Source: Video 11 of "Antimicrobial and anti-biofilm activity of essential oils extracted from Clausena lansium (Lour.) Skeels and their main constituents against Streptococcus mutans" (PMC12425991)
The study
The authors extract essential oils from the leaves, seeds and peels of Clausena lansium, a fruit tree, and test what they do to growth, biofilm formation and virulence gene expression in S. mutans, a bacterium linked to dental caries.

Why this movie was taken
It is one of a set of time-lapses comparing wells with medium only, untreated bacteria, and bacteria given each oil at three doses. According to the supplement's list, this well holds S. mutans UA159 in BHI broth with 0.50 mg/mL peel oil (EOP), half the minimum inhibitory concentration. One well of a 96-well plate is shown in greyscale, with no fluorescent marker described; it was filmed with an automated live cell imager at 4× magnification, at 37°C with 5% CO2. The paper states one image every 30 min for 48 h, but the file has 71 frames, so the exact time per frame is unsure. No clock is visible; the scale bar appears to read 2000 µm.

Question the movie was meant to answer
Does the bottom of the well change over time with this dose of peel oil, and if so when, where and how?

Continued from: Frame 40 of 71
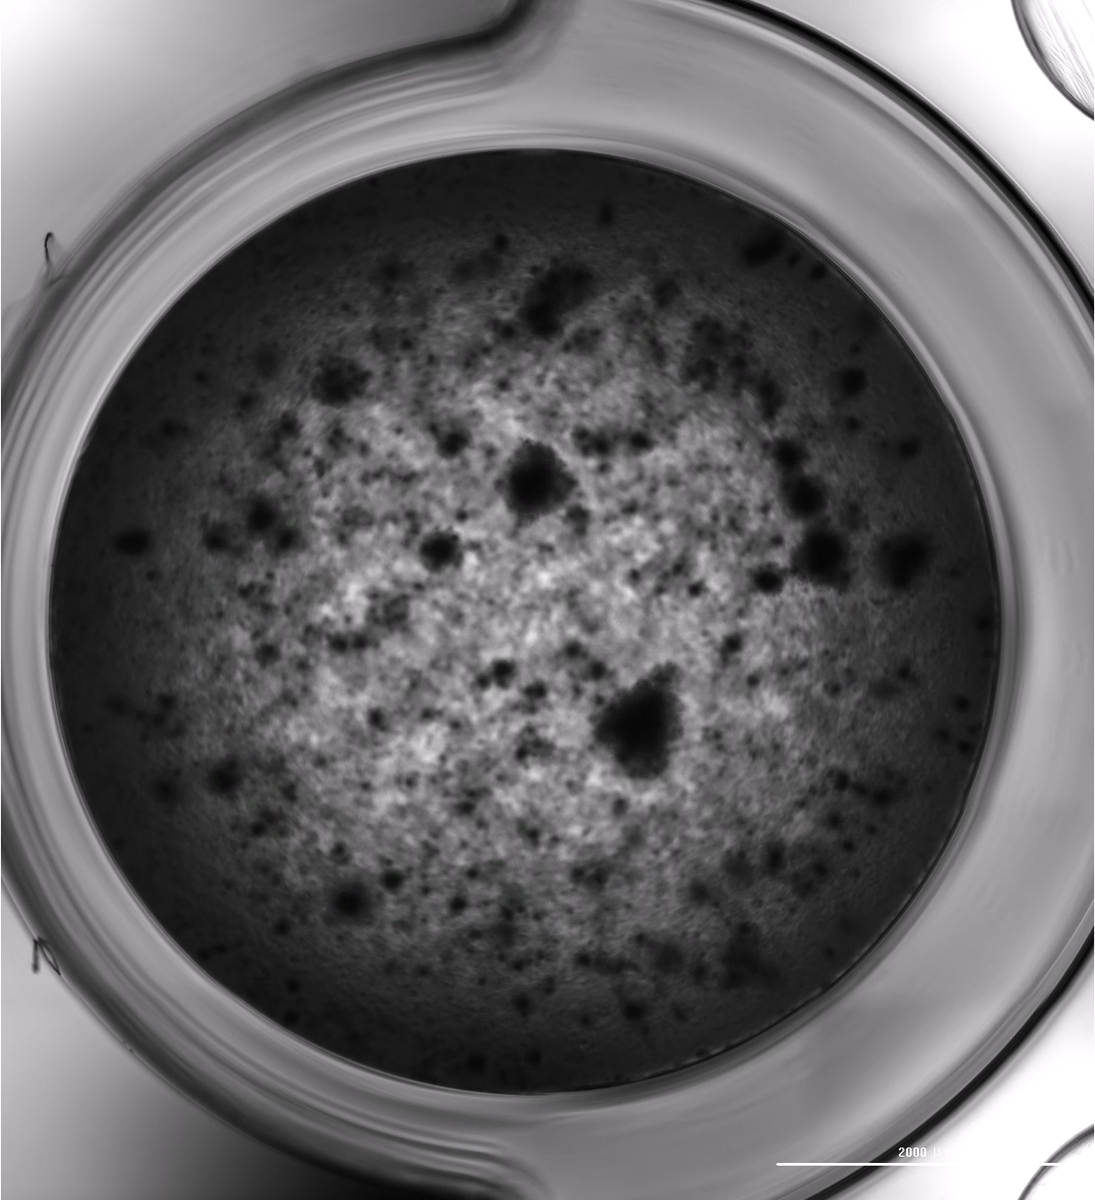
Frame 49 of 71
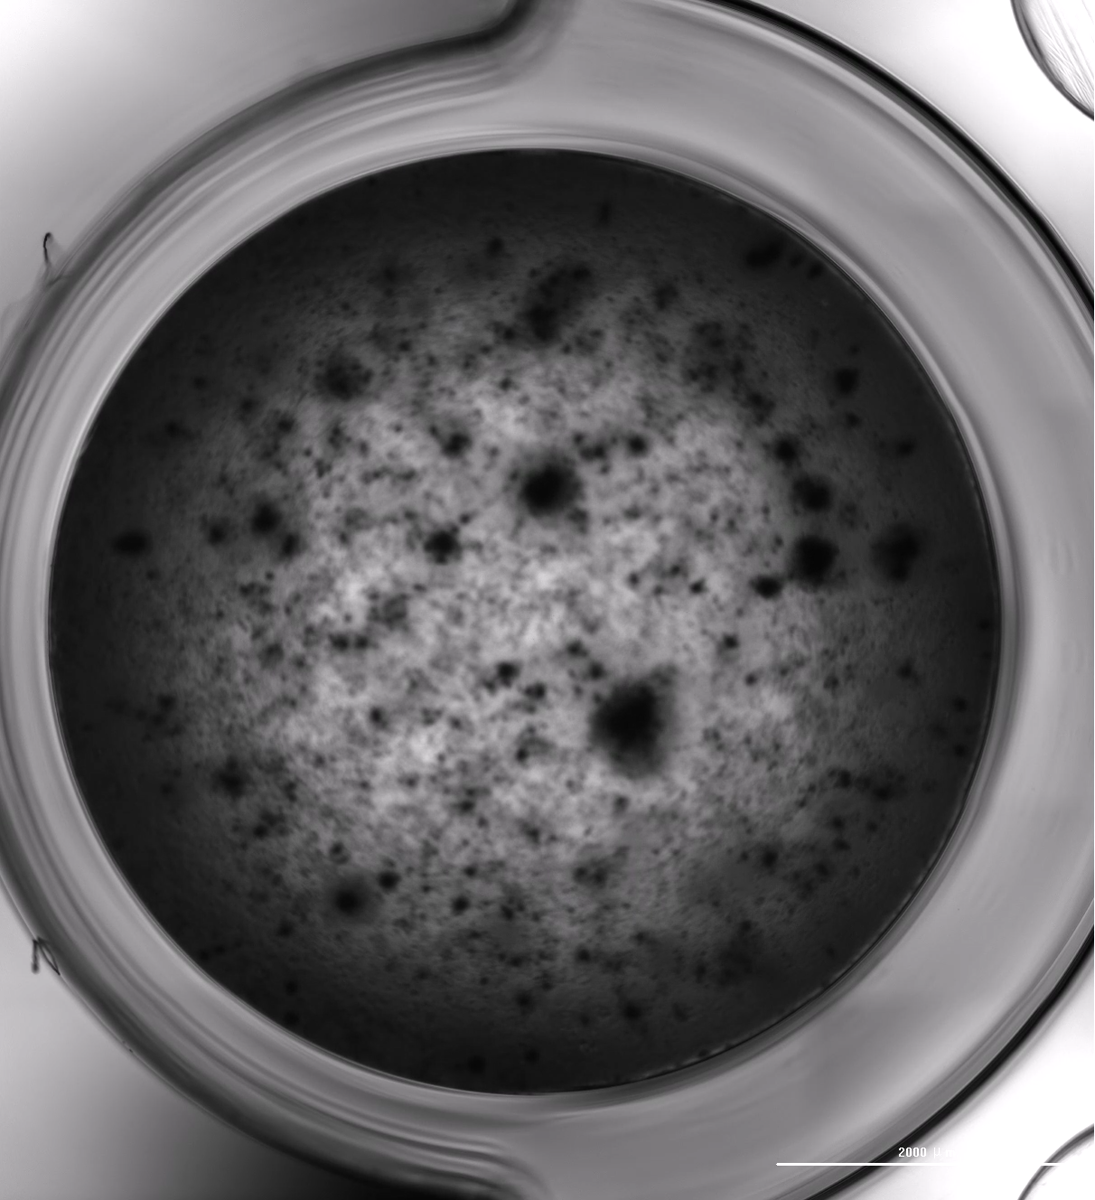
The culture is now losing structure rather than adding biomass: both the aggregates and the carpet have begun to loosen. From about frame 45 the colony above centre and the largest one lost their crisp, granular edges, and their opaque areas shrank by about a quarter, leaving darker cores in a hazy fringe; the largest lost most of its pointed tip. Several diffuse clumps nearer the wall also faded.

The small grains of the carpet stayed in place but became paler, losing roughly a fifth of their contrast, and a third beside the large aggregates on one side of the well. The pale gaps hardly changed, so light is being let through where cells were densest, and nothing has visibly filled the gaps. Blur across the whole well is unlikely, since compact clumps remain sharp.

Loosely joined chains slumping or shedding would explain this, as would some cells lysing. In other work, ageing *S. mutans* biofilms shed material in which surface adhesins have turned into amyloid (PMC9431626), and a signalling peptide makes some cells lyse (PMC10308232); neither is shown here, nor is an oil effect.

The colony above centre slid almost 0.1 mm, and the row that had begun to touch has reopened gaps. That contact was therefore not a lasting merger, which supports loose attachment.

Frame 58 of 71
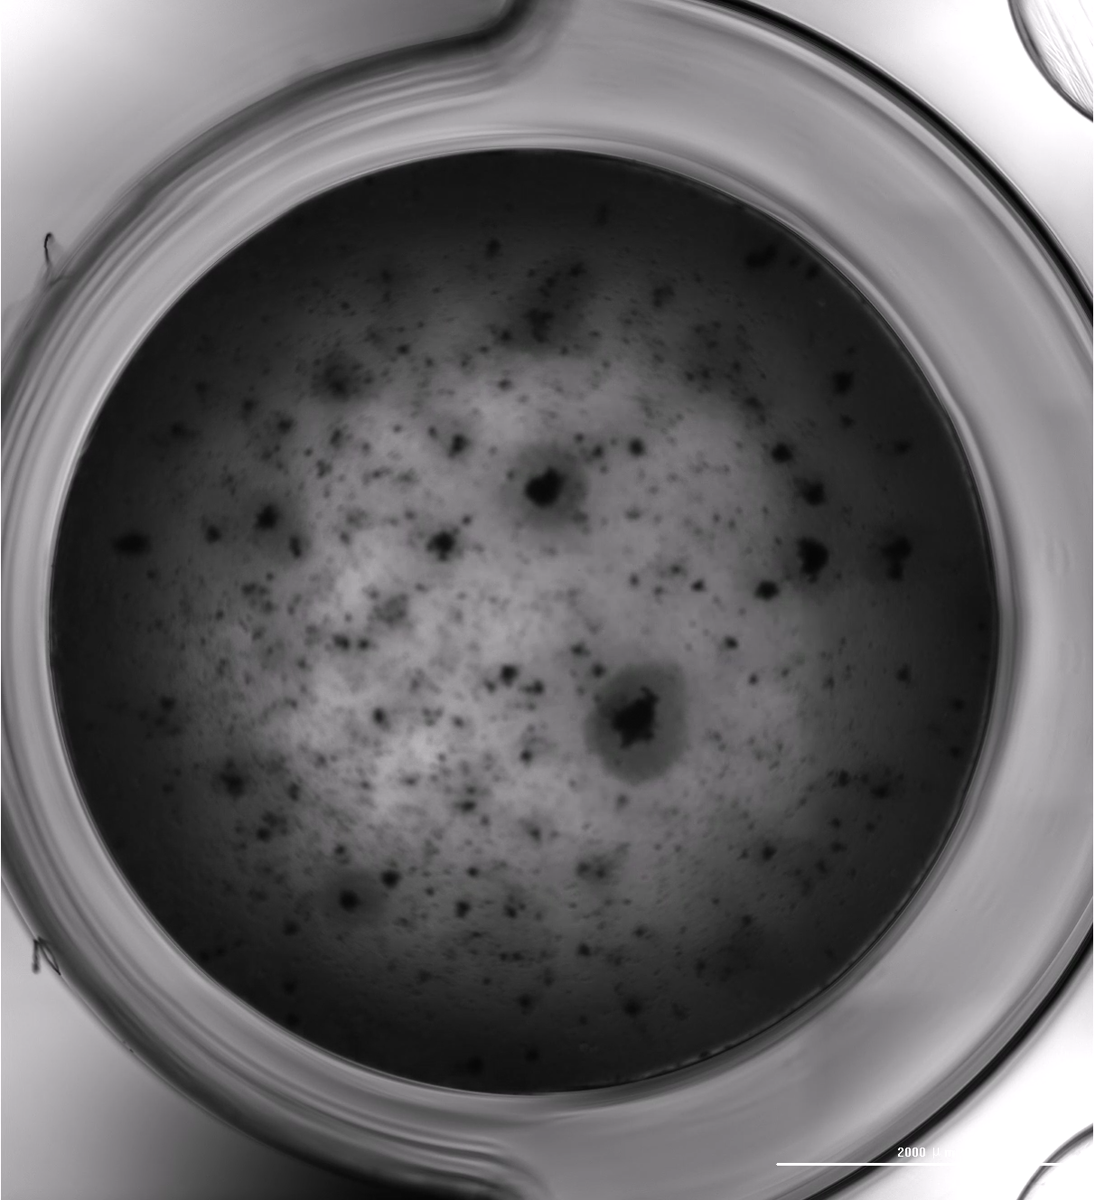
The bacteria are redistributing rather than simply growing: the dense aggregates thin at their flanks while the carpet between them becomes more even. The opaque parts of the two largest aggregates lost about 40% of their area. The largest became a jagged core inside a translucent, clearly bordered halo whose outer edge crept outward by roughly 20 to 70 µm on several sides, and the one above centre followed with a weaker halo. Such sharp cores make defocus an unlikely main cause of the haze. Loosely held chains have probably slumped into a thin skirt, though lysis or matrix left after cell loss could look similar.

The carpet's mottling faded gradually, first on the side holding the largest aggregate and the row of colonies, then toward the opposite side, where some survives. Beside the aggregates the floor lost about a quarter more light than before, while the opposite side stayed level, so this is not clearance. Cells probably came loose from the aggregates and resettled nearby as a finer layer, or stayed suspended and scattered light. Compact clumps stayed in place, so they are probably bound more tightly.

The untreated well also let go of its floor in this interval, but its opaque film lifted as one sheet between two frames. Late loosening is therefore not peculiar to the oil; coming apart piece by piece may be. Ageing, acid or oil could each weaken the bonds.

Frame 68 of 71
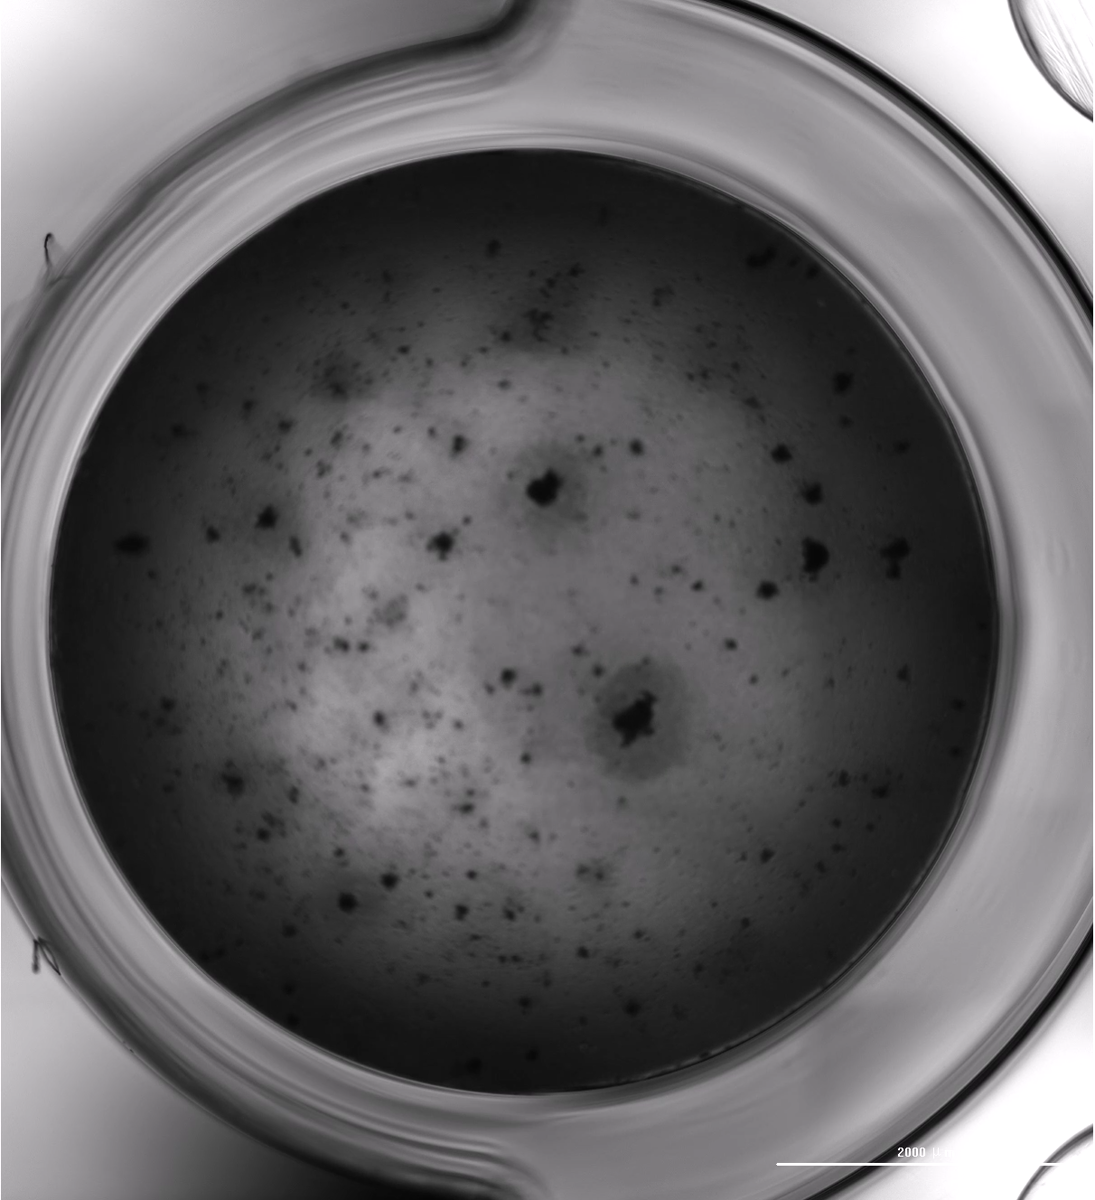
The bacteria are still shifting from a clumped culture toward a smoother, more even layer. Over about 5 h at the stated interval, many small grains faded where they lay, and the smooth zone around the two large aggregates crept toward the opposite side of the well. The floor near the aggregates removed a further 15 to 20% more light, while the far side stayed nearly level. Cells are therefore probably dispersing from dense places and resettling or staying suspended nearby. Lysis could add to the fading, but alone should let more light through; renewed growth of loose cells could also dim the zone, though no clump enlarged.

The largest aggregate lost about another third of its opaque area and became more jagged, and the one above centre lost about a quarter. The halo of the largest no longer spread: it kept nearly the same outline and blended into darker surroundings. The skirt thus seems to have reached its limit, and the core now thins in place, shedding loose material around a tightly bound centre. Compact clumps remain sharp and fixed, perhaps held by denser matrix or cell-to-cell adhesion. Whether starvation, acid or oil loosens the rest remains unresolved.

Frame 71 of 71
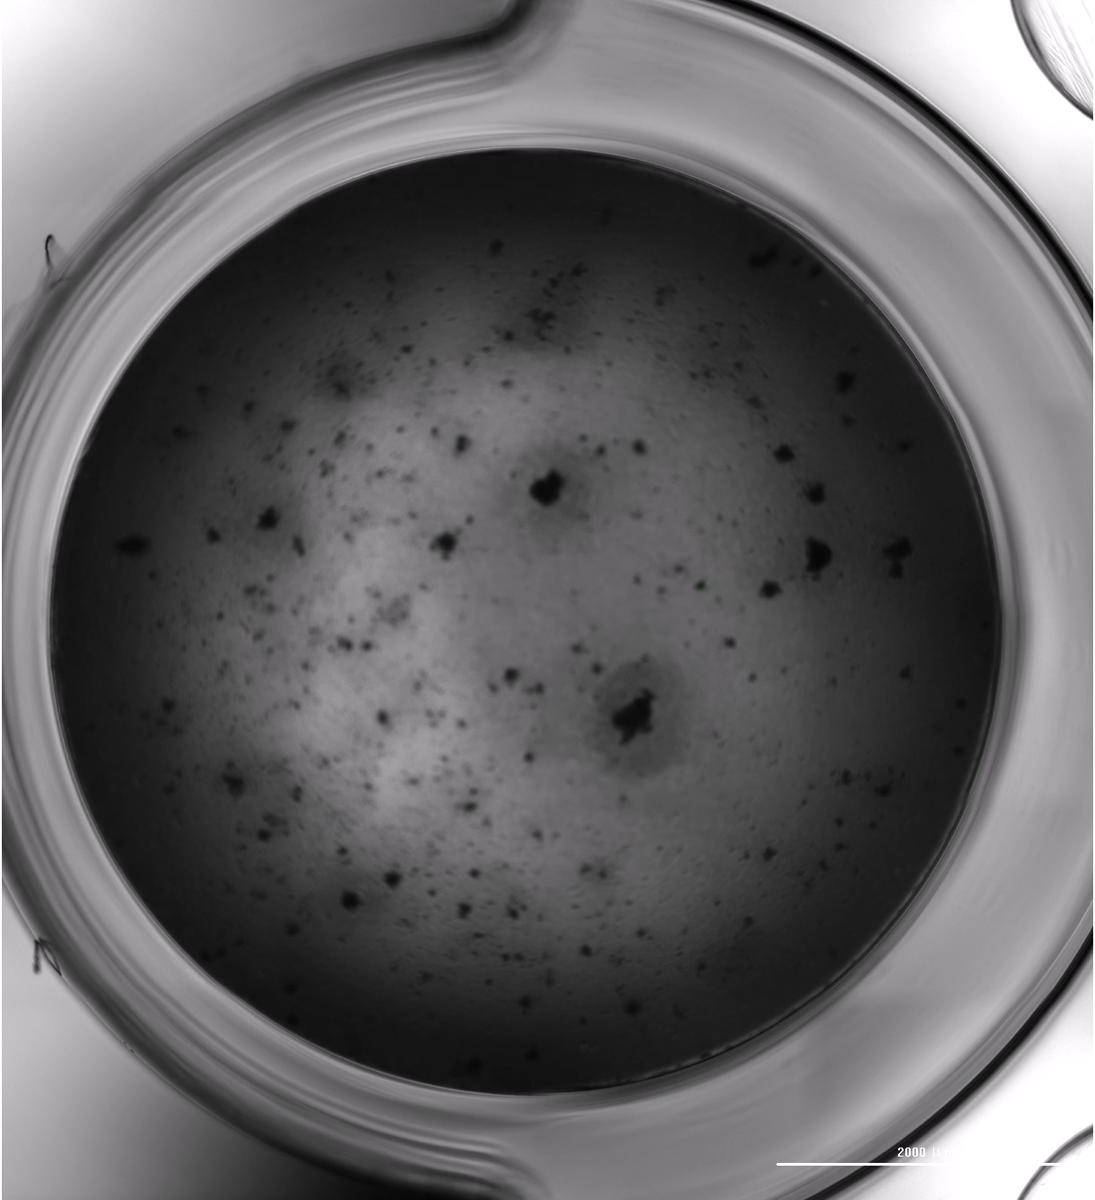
The slow redistribution is still running: over about 1.5 h at the stated interval the bacteria show no new colonies and no clearing, but the smooth zone continues to dim at nearly the earlier pace, and the opaque cores of the two large aggregates shrink by a few percent more. The small grains and the row of colonies otherwise keep their pattern, and most clumps only share a tiny stage shift. The largest aggregate's core slid about 20 µm within its still-fixed halo between the last two frames, which fits loose attachment, although the move is close to the measurement limit.

Across the movie, half the MIC of peel oil allowed the bacteria to multiply into visible microcolonies and add biomass exponentially, then plateau near frame 35. They later thinned and redistributed, leaving compact clumps over a more even layer. Nutrient exhaustion and acid probably explain the stop, but the movie does not show whether the cells are dormant or dead.

The untreated well lost a tenth of its light by about frame 5, against frame 23 here, and went on to become almost opaque. It formed a near-uniform film, not scattered aggregates. The oil therefore probably delayed growth, reduced its yield and made it patchy, as far as one well of each can show.

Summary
*S. mutans* is a non-motile, chain-forming coccus, so clusters grow as daughters stay joined and settling cells stick. Times assume 30 min per frame; if 71 frames span 48 h, they run about 37% later. Two pairs of frames (35 and 36, 66 and 67) are nearly identical in every well, so timing is approximate.

The culture showed no visible biofilm through 4.5 h, although two founders were already gaining contrast. By 9 h the bacteria had formed separate microcolonies and a fine carpet. The light they removed doubled about every 1.5 h until about 14 h, and accumulation stopped near 17 h; the colony above centre reached about 0.45 mm. Most round spots in frame 1 never became colonies. They also occur in other oil wells but hardly in medium alone, so many were probably oil droplets.

The carpet was nearly static around 17 to 19.5 h, probably because glucose ran out and acid accumulated, as known for this species. Its grains then began to pale, and from about 22 h the large aggregates lost their granular edges. By 28.5 h they were dense cores in translucent halos, and the carpet was smoothing. This continued slowly to 35 h, leaving compact clumps over a dim, more even background.

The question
Yes, the well bottom changes. Frames 1 to 10 show scattered spots and two slowly darkening founders; frames 13 to 19 show microcolonies appearing across the visible floor; frames 19 to 35 show accumulation, then a plateau to about frame 40. From about frame 40 the carpet pales, and frames 45 to 71 show aggregates thinning and the floor smoothing, first beside the two largest aggregates, then toward the opposite side. The last frames are still changing slowly.

The other wells help with how. Medium alone stayed clear. Untreated bacteria removed a tenth of the light by about frame 5, against frame 23 here, and about 95% in the end, against about half at the plateau here. Their film was nearly uniform and peeled off as a sheet between frames 49 and 50. Peel oil at its MIC kept the well nearly clear until about frame 40, when scattered aggregates appeared. Half the MIC thus probably delays growth, lowers its yield and favours separate clumps, but each condition is a single well. Transmitted light cannot separate attached from suspended cells, live from dead, or growth from settling.

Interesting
1. The opaque part of the largest aggregate shrank by about 70% to a jagged core, while a halo spread slightly and then stayed fixed (frames 40, 58, 71). The halo could be matrix or a thin cell layer left after loosely held chains slumped, dispersed or lysed. The thinning is clear; its cause is uncertain. Live/dead, extracellular DNA and glucan stains, with confocal stacks, would test it.

2. The carpet's mottling faded as a zone crossing the well, and the floor near the large aggregates dimmed while the far side stayed level (frames 49 to 71). Cells shed by the aggregates may have resettled nearby, or loose cells may have grown again. I am fairly sure of the direction, unsure of the mechanism. Replicate wells, a pH dye and labelled cells would help.

3. All oil wells compared (peel MIC, and seed and leaf half MIC) grew as isolated aggregates, unlike the untreated film. Oil may leave few founders able to grow, weaken attachment, or make cells stick to each other or to droplets. In this well large and small clumps widened in similar proportion (frames 27 to 40), so division could explain most of it, yet some large aggregates slid. Confidence is moderate. Mixing two differently labelled strains would separate capture from clonal growth; gentle rinsing would test attachment, and a stain for oil would show whether colonies start on droplets.

